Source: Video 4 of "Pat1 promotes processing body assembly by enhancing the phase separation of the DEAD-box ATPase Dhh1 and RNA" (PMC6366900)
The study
The authors ask how the protein Pat1 and the DEAD-box ATPase Dhh1 act in forming processing bodies (PBs), cytoplasmic granules of mRNA and protein, using mutants in living Saccharomyces cerevisiae and purified components.

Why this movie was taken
It belongs to a set comparing wild-type Dhh1, two Dhh1 mutants and cells without Dhh1. These cells carry Dhh1 S292D/N294D, described earlier as partially impaired in binding Pat1. They are treated with 10 µM hippuristanol, which blocks translation initiation (eIF4A), so PBs can be tested without glucose starvation. Markers: mutant Dhh1-GFP and Dcp2-mCherry, both PB components; a PB is scored as a spot with both. The three panels are unlabelled: apparently GFP (left), mCherry (middle) and merge (right, GFP green, mCherry red). Widefield fluorescence, single plane, every 5 min for 3 h, played at 7 frames per second; the file holds repeated frames. No clock or scale bar; exact delay after drug addition not stated.

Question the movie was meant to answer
Do Dhh1-GFP and Dcp2-mCherry change their distribution in these mutant cells during hippuristanol treatment, and if so when and where?

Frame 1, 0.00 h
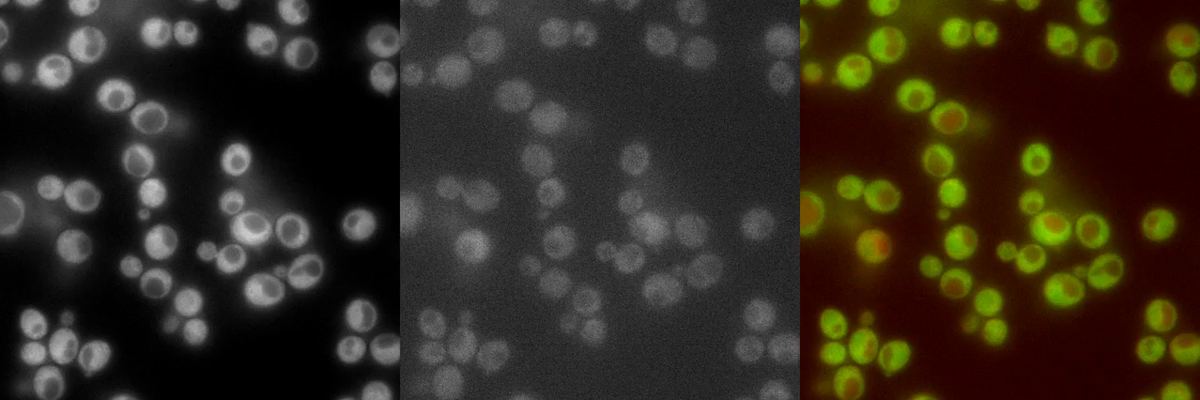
These budding yeast cells carry two parts of the mRNA decay machinery: Dhh1, a DEAD-box ATPase that binds RNA, and Dcp2, the catalytic subunit of the decapping enzyme. From other work, Dhh1 bound to ATP and RNA can condense with its partners into processing bodies, Pat1 promotes this assembly, and Not1 opposes it by stimulating Dhh1's ATPase. Hippuristanol blocks eIF4A, so ribosomes should run off and leave mRNAs free to enter PBs while glucose is still present. The S292D/N294D mutation weakens Dhh1's grip on Pat1, so the test is whether a larger pool of untranslated mRNA can still drive assembly when that contact is impaired.

At this point the mutant cells have no evident PBs. Dhh1-GFP is dispersed through the cytoplasm of mothers and small buds and is largely kept out of the large vacuole, which leaves a rounded dim compartment in many cells. Dcp2-mCherry is faint and also diffuse, without distinct spots, though its signal is so close to background that small clusters could be missed. The vacuoles look relatively richer in mCherry in the merge mainly because Dhh1-GFP is excluded there; weak autofluorescence may contribute, so this is not evidence of Dcp2 recruitment.

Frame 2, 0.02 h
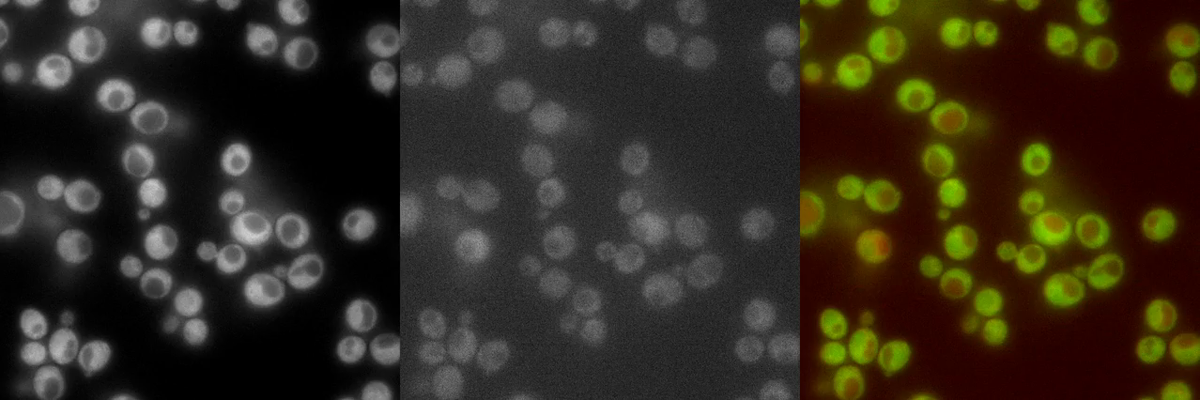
The cells show no change in either protein: mutant Dhh1-GFP is still spread through the cytoplasm and kept out of the vacuoles, and Dcp2-mCherry remains faint, without distinct spots. Every cell, bud and vacuole is also in the same place. Because images were taken only every 5 min and the file repeats frames, this is almost certainly the same exposure shown again. It therefore says nothing about how stable the diffuse state is, or whether hippuristanol has begun to release mRNAs from ribosomes. The starting state described earlier stands, and the first real test of PB assembly will come with the next new exposure.

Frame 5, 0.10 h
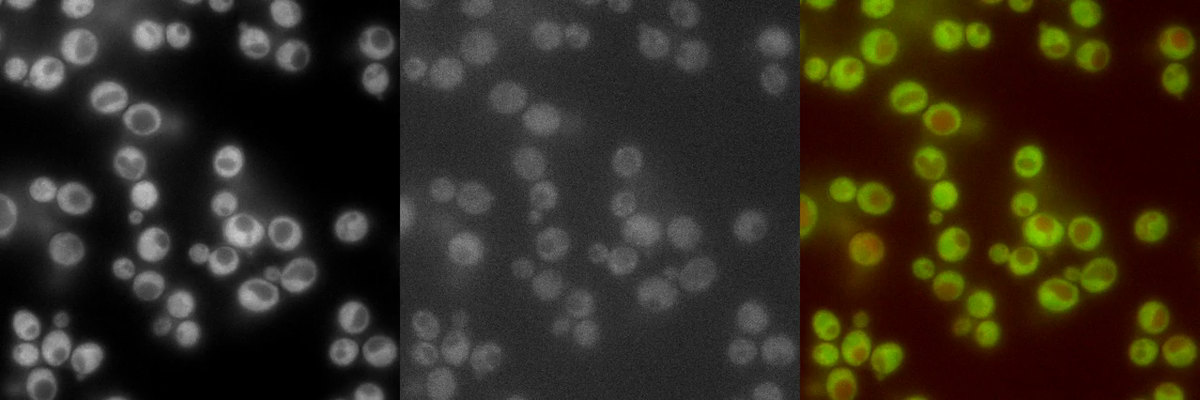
Dhh1 S292D/N294D has still not condensed at this first clearly new time point, about five minutes after the start. Dhh1-GFP stays dispersed through the cytoplasm of mothers and buds, and Dcp2-mCherry remains faint with no convincing spots, so no PB can be scored.

The vacuoles, by contrast, look different within individual cells: one outline is now lobed, others have shifted, and one large vacuole is barely visible in this plane. The cytoplasm carrying Dhh1 fills whatever space the vacuole leaves, so these local changes in Dhh1-GFP reflect cell geometry rather than recruitment. The vacuoles are probably moving or changing shape, though a small focus change could contribute.

In yeast, ribosomes can run off within minutes once initiation is blocked, so some mRNAs may already be free and bound by Dhh1 in complexes too small to resolve. Slow drug action or impaired assembly from weak Pat1 binding would look the same this early.

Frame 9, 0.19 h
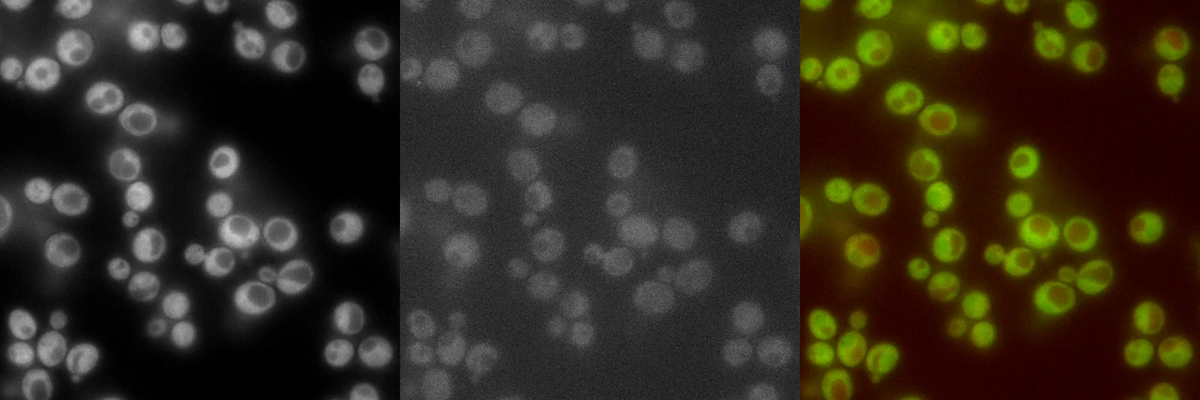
Dhh1 S292D/N294D remains dissolved in the cytoplasm about ten minutes into imaging, so any mRNA that hippuristanol has freed from ribosomes has not yet gathered into visible PBs. Dhh1-GFP fills mothers and buds smoothly, and Dcp2-mCherry forms no convincing spots; the few specks barely above its noise have no Dhh1 partner.

The vacuoles account for the clearest change. The vacuole that was barely visible five minutes ago is now distinct, another cell's dark band has become separate rounded compartments, and others have widened or shifted. Because neighbouring cells change differently, vacuole movement or remodelling is likely, though refocusing could add to it. Dhh1 is simply being displaced with the cytoplasm.

Dcp2-mCherry looks slightly dimmer in several cells, more likely from bleaching or focus than from protein loss. This early absence fits weak Pat1 binding limiting assembly, but slow PB growth remains possible, and only comparison with wild-type Dhh1 can separate them.

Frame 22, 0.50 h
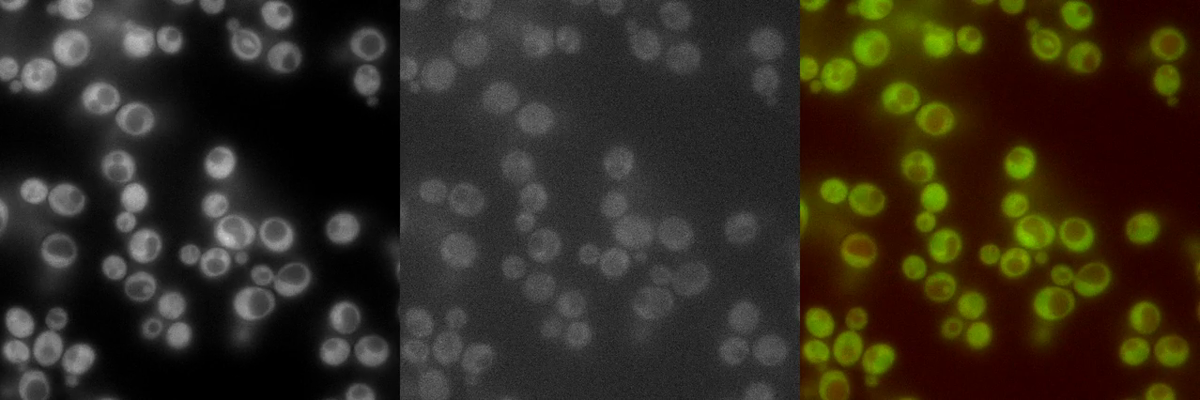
Dhh1 S292D/N294D still does not gather into PBs after about half an hour of imaging, although the cells are visibly growing. Dhh1-GFP remains dispersed in the cytoplasm, and Dcp2-mCherry is faint and mottled, without distinct spots. Small buds enlarge: one is about 40% wider than at the start while the cell next to it keeps its size, and a nub at another cell's edge becomes a clear bud. Unchanged neighbours make real growth more likely than a focus shift. Bud growth normally depends on continued protein synthesis, so translation is probably not fully blocked in every cell, unless buds are being filled from the mother's reserves. The absence of PBs could therefore partly reflect incomplete drug action. Against that, wild-type cells in the companion movie already carry Dcp2 foci with Dhh1 partners in about a quarter of cells at this labelled time, so impaired assembly remains the stronger explanation.

One cell briefly shows a pale Dhh1-GFP patch inside its vacuole outline. It has no Dcp2 partner, and by the next exposure small rounded vacuole profiles occupy that area, so it was probably cytoplasm between vacuole lobes. Elsewhere, one cell's large vacuole profile shrinks and another's becomes round and central, consistent with continued remodelling or movement through the plane.

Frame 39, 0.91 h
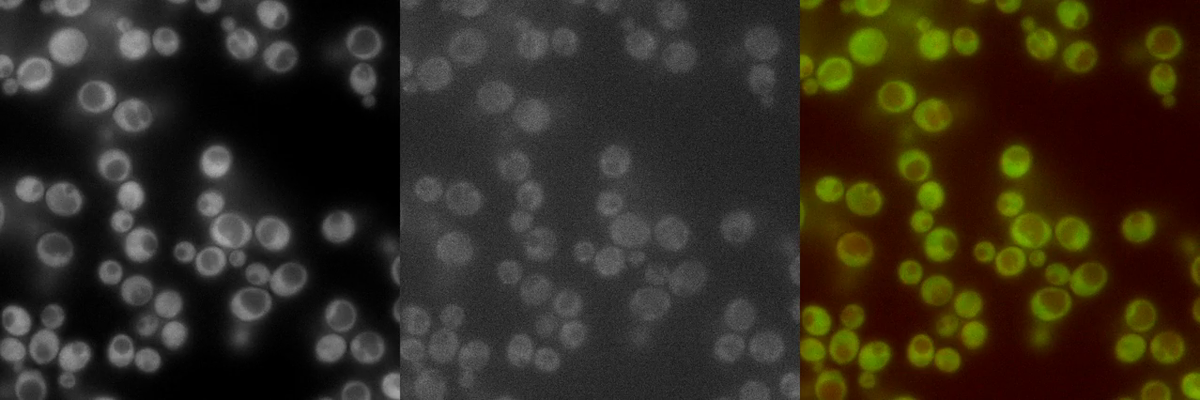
Dhh1 S292D/N294D still stays dissolved after nearly an hour of imaging, and no PB can be scored. Dhh1-GFP remains spread through the cytoplasm, and Dcp2-mCherry forms no distinct spots. One large cell had a small brighter Dhh1 patch beside its vacuole; it had no clear Dcp2 partner and soon disappeared, so it was not a lasting PB. Persistent absence over many exposures makes merely slow PB growth less likely and fits weak Pat1 binding limiting assembly, although clusters below resolution remain possible.

Buds are still enlarging, but at different rates. A small bud beside the central group widens by about a fifth, while the bud that grew fastest earlier adds only a few per cent. The block to growth is therefore not complete at first, and it probably tightens cell by cell as the drug acts or reserves run down.

Vacuoles keep rearranging: in a few cells, two or more profiles give way to one larger one, perhaps by fusion, though others come and go as they cross the focal plane. Two cells appear abruptly beside a lower cluster; they must have drifted or settled there, not been born. They too lack PBs.

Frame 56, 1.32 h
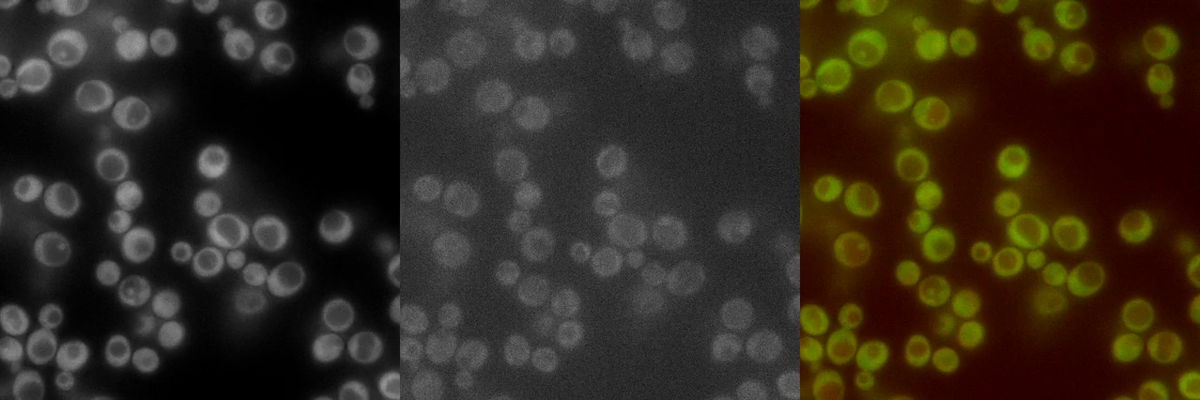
Dhh1 S292D/N294D is still mostly dissolved, but in a few cells it now shows small compact spots for the first time. They lie inside or over the dim vacuole outline rather than in open cytoplasm. One cell has a spot that is clear, then weaker, then absent, then present again elsewhere in the same vacuole profile; by the end at least two other cells have one. Dcp2-mCherry shows no matching spots, so none scores as a PB, although its weak signal could hide a faint partner. The spots may be material moving inside the vacuole, perhaps Dhh1-GFP delivered there for breakdown, or cytoplasm pinched against the vacuole surface. Small Dhh1 assemblies lacking Dcp2 are also possible.

One vacuole goes from a single round profile to two lobes and back within minutes, so the merging I suggested earlier may often be reversible remodelling or rotation. A large lower cell dims and blurs, most likely leaving the focal plane rather than losing Dhh1.

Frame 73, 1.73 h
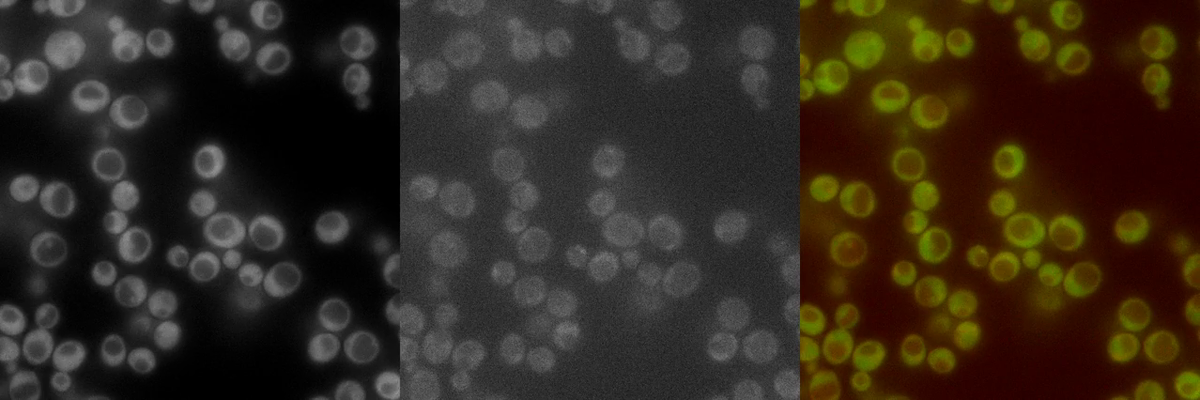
Dcp2-mCherry now gathers into small, distinct spots for the first time, but only in a few cells and only briefly. The first appear at about 1.42 h near the cell edge, and by 1.54 h about five cells have one. Two cells show a spot in two successive exposures each, at a changed position both times; the later of these cells keeps its spot until about 1.63 h. By 1.73 h only one weak spot remains in the plane. In one cell mutant Dhh1-GFP shows a small local brightening at the Dcp2 spot at 1.54 h, but not when the spot is next seen, making it a possible but unconfirmed PB; elsewhere a Dhh1 partner is uncertain. Weak Pat1 binding may therefore allow rare assembly without sustaining it, though Dcp2 could also be clustering without much Dhh1, and most Dhh1 remains dispersed.

The Dhh1 spots at vacuoles behave differently: one vanishes and a blurred one returns in the same cell, without a clear Dcp2 partner. Vacuoles also keep rearranging; one large profile is replaced by Dhh1-filled cytoplasm as the vacuole shifts or changes shape.

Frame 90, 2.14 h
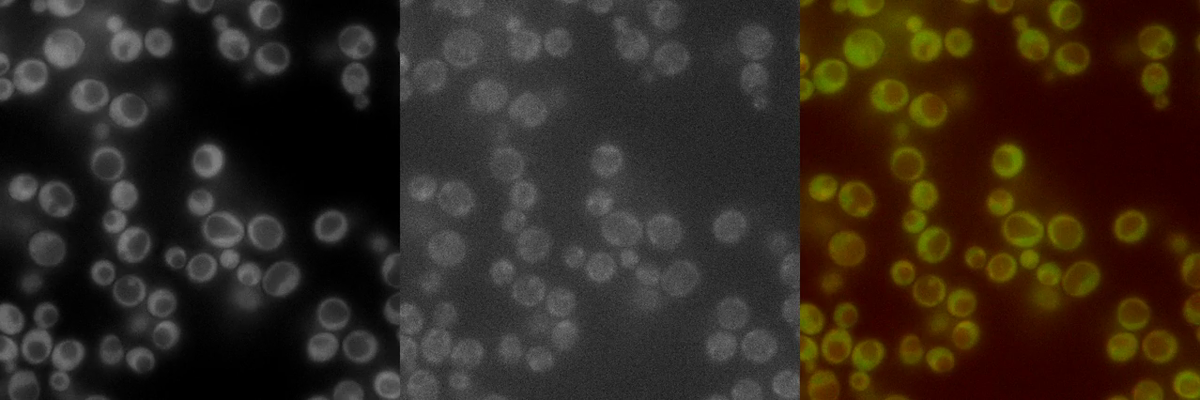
Dcp2-mCherry forms spots again, sharper than before but still in only a few cells. The cell that had a Dcp2 spot with a possible Dhh1 partner earlier shows one again in three successive exposures, bright at 1.85 h, weaker at 1.94 h and bright at 2.04 h, each time at a different place. It is perhaps a single body moving through the plane, so its absence at 2.14 h need not mean it dissolved. Single spots appear in a few other cells, including one in the lower cluster, and by 2.14 h none is distinct. Dhh1 S292D/N294D mostly stays dispersed and shows no clear focus at the recurring spot. One cell near the lower edge does have a faint Dhh1 point exactly where its Dcp2 spot lies at 2.04 h, for a single exposure. Most of these bodies therefore look like Dcp2 assemblies poor in Dhh1, with mutant Dhh1 joining rarely and weakly. Dcp2 can probably cluster through other contacts: Edc3 and the Lsm4 tail support PB assembly in yeast [PMC5087693].

In the lower cluster, vacuoles widen into large round profiles in cells where cytoplasm dominated; another vacuole fades. These opposite changes point to vacuoles moving or remodelling. A small Dhh1 patch at one vacuole's edge has no clear Dcp2 partner.

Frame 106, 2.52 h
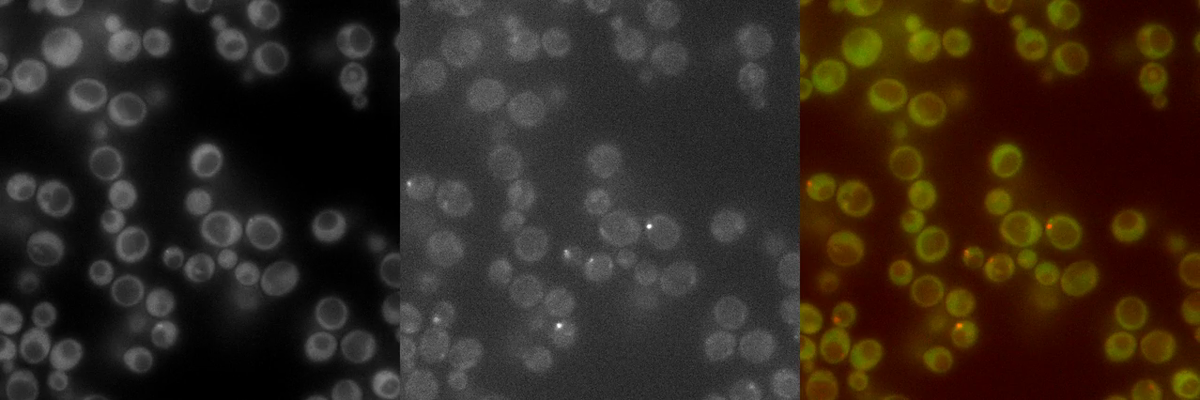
Dhh1 S292D/N294D now joins Dcp2 in small foci repeatedly, giving the first convincing PBs of the movie, though only in a minority of cells. At 2.26 h a small cell gains a Dcp2-mCherry spot with a Dhh1-GFP point beside its vacuole. The pair is still there in the next two exposures, at a shifted position. By 2.35 h about seven cells carry Dcp2 spots, and one of these, where two cells of the lower-left cluster touch, already has a sharp Dhh1 point. By 2.45 h Dhh1 partners are visible in at least two more cells, a round cell at its edge and another lower cell. Apart from the small cell, most bright spots are seen at one place for only one exposure, as expected if bodies move through a single plane.

Weak Pat1 binding thus probably makes assembly rare and late rather than impossible. Prolonged initiation block may enlarge the free mRNA pool until residual contacts suffice, although cell stress could contribute. Dhh1 at these Dcp2 foci typically rises only about a fifth above the cytoplasm around it, so most Dhh1 stays dispersed. A ring-like Dhh1 patch within one vacuole outline lacks Dcp2 and disappears, consistent with cytoplasm folded between vacuole lobes.

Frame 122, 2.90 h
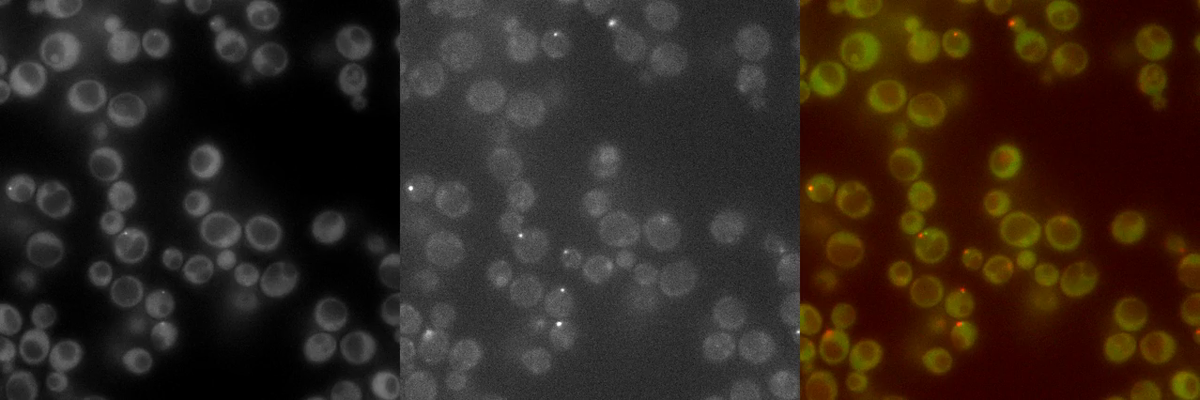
Dcp2 now forms foci in more cells than at any earlier point, and Dhh1 S292D/N294D joins about half of them, so PB assembly is increasing late in the treatment. In the exposure shown at 2.90 h, Dcp2-mCherry spots sit in about a quarter of the cells. At least six cells have a matching Dhh1-GFP point: the small cell that formed a PB earlier, a cell at the edge of the field where Dcp2 spots had come and gone, a bud-sized body, and others where the pair lies beside the vacuole or at the cell edge. In several of these no sharp pair was present in the exposure before.

The rise is not steady, as sharp Dcp2 spots thin out after 2.52 h before returning. In one round cell, Dcp2 is a blurred glow at 2.57 h, a sharp edge spot with Dhh1 at 2.76 h, then a glow again. This probably reflects a body moving through the single focal plane, so I may have overstated how short-lived these assemblies are.

Most Dhh1 stays dispersed, consistent with weak Pat1 binding limiting recruitment. A recurring Dhh1 patch in one vacuole outline has no clear Dcp2 partner, so it is probably infolded cytoplasm.

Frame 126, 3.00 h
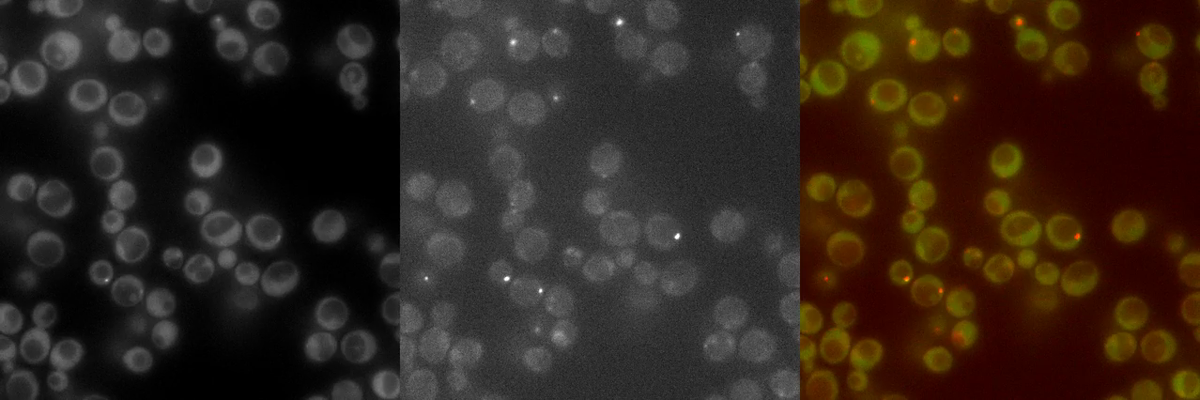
Dcp2 is still assembled into PB-like foci as the movie ends, in about a third of the cells, but only some of the pairs seen at 2.90 h persist. A bud-sized body keeps a bright Dcp2 focus with a Dhh1 point, and another cell keeps a weaker pair beside its vacuole, both slightly shifted. By contrast, the cell at the field edge no longer shows its pair. By 2.98 h a different small cell, which earlier held a blurred Dcp2 glow, has the sharpest Dhh1-Dcp2 pair, and two larger cells have bright Dcp2 spots with weaker Dhh1 brightening at the cytoplasmic edge. Several other cells have Dcp2 without an obvious Dhh1 partner. In the lower cluster, one sharp Dcp2 spot blurs into a glow, which favours movement through the plane for at least that body; dissolution and new assembly could explain others. The 3.00 h image repeats the 2.98 h exposure, so it adds no evidence of persistence.

Over three hours, then, Dhh1 S292D/N294D stayed mostly dispersed, rising typically only about a quarter above nearby cytoplasm at late Dcp2 foci, with PBs appearing late and in a minority of cells. That fits partially impaired Pat1 binding limiting assembly without abolishing it.

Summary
Dhh1, a DEAD-box ATPase, and the decapping enzyme subunit Dcp2 act on mRNAs leaving translation. From other work, ATP- and RNA-bound Dhh1 promotes PB assembly and Not1 opposes it through Dhh1's ATPase [PMC5096884]; Pat1 supports assembly. Hippuristanol should free mRNAs from ribosomes without glucose loss; the movie does not show that release directly.

For the first hour, Dhh1 S292D/N294D stayed dispersed in cytoplasm around changing vacuoles, and Dcp2 formed no clear foci. Several buds grew during this time, one by about half in width, then nearly stopped, so growth was not arrested at once. From about 1.0 h, a few cells showed Dhh1 spots over vacuoles without Dcp2. Sparse Dcp2 spots appeared from 1.42 h and came and went through 2.14 h. Convincing Dhh1-Dcp2 pairs appeared from 2.26 h, and Dcp2 foci were most widespread at 2.9-3.0 h, in about a quarter to a third of cells. Most Dhh1 never condensed. Its gradual dimming is probably mainly bleaching, since wild-type cells dim too. Weak Pat1 binding probably limits assembly, with prolonged mRNA release or stress allowing some late PBs.

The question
Both proteins change distribution, but late, in a minority of cells, and unequally. Dcp2 forms scattered foci from 1.42 h, few with a visible Dhh1 partner; repeated pairs appear from 2.26 h, in at least six cells at 2.90 h. They lie in cytoplasm, at the cell edge or beside the vacuole. The companion wild-type movie shows the contrast: a first matched focus by 0.1 h, about a quarter of cells with Dcp2 foci by 0.5 h and over half at the end. Dhh1 typically rises nearly 190% above nearby cytoplasm at bright late Dcp2 foci there, against about 25% here. R295D cells resemble these cells, with somewhat fewer foci. Assembly is therefore delayed, reduced and poor in Dhh1, not abolished. Timing is approximate: the delay after drug addition is unknown, the file holds only thirty distinct exposures, which would span about 2.4 h at one per 5 min, and a single plane misses foci. Unknown display scaling limits comparison of intensities between movies.

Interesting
First, many Dcp2 foci precede or lack visible Dhh1. Dcp2 may assemble through other contacts, such as Edc3, with mutant Dhh1 joining poorly. In the companion movie of cells without Dhh1, a bright Dcp2 focus appears in one cell at the end, so Dcp2 can cluster without Dhh1 at least rarely. Moderate confidence. Fast z-stacks, a third PB marker and deletion of EDC3 would test this.

Second, foci differ strongly between neighbours, and late on some of the sharpest lie in small cells and a bud-sized body. Cell age, cycle stage, drug uptake or failing health could set the threshold. Early bud growth suggests that the translation block may not be complete or simultaneous everywhere. The heterogeneity is secure; a link with size is a guess. Bud-scar staining, a viability dye and a single-cell translation reporter would separate these causes.

Third, Dhh1 spots appear over vacuoles while vacuoles remodel, and similar bodies occur in the R295D movie, so they are not peculiar to this mutant. This could reflect Dhh1-GFP delivery for breakdown, or simply infolded cytoplasm. Low confidence. FM4-64 labelling in three dimensions, with atg1 and pep4 mutants, would test it.

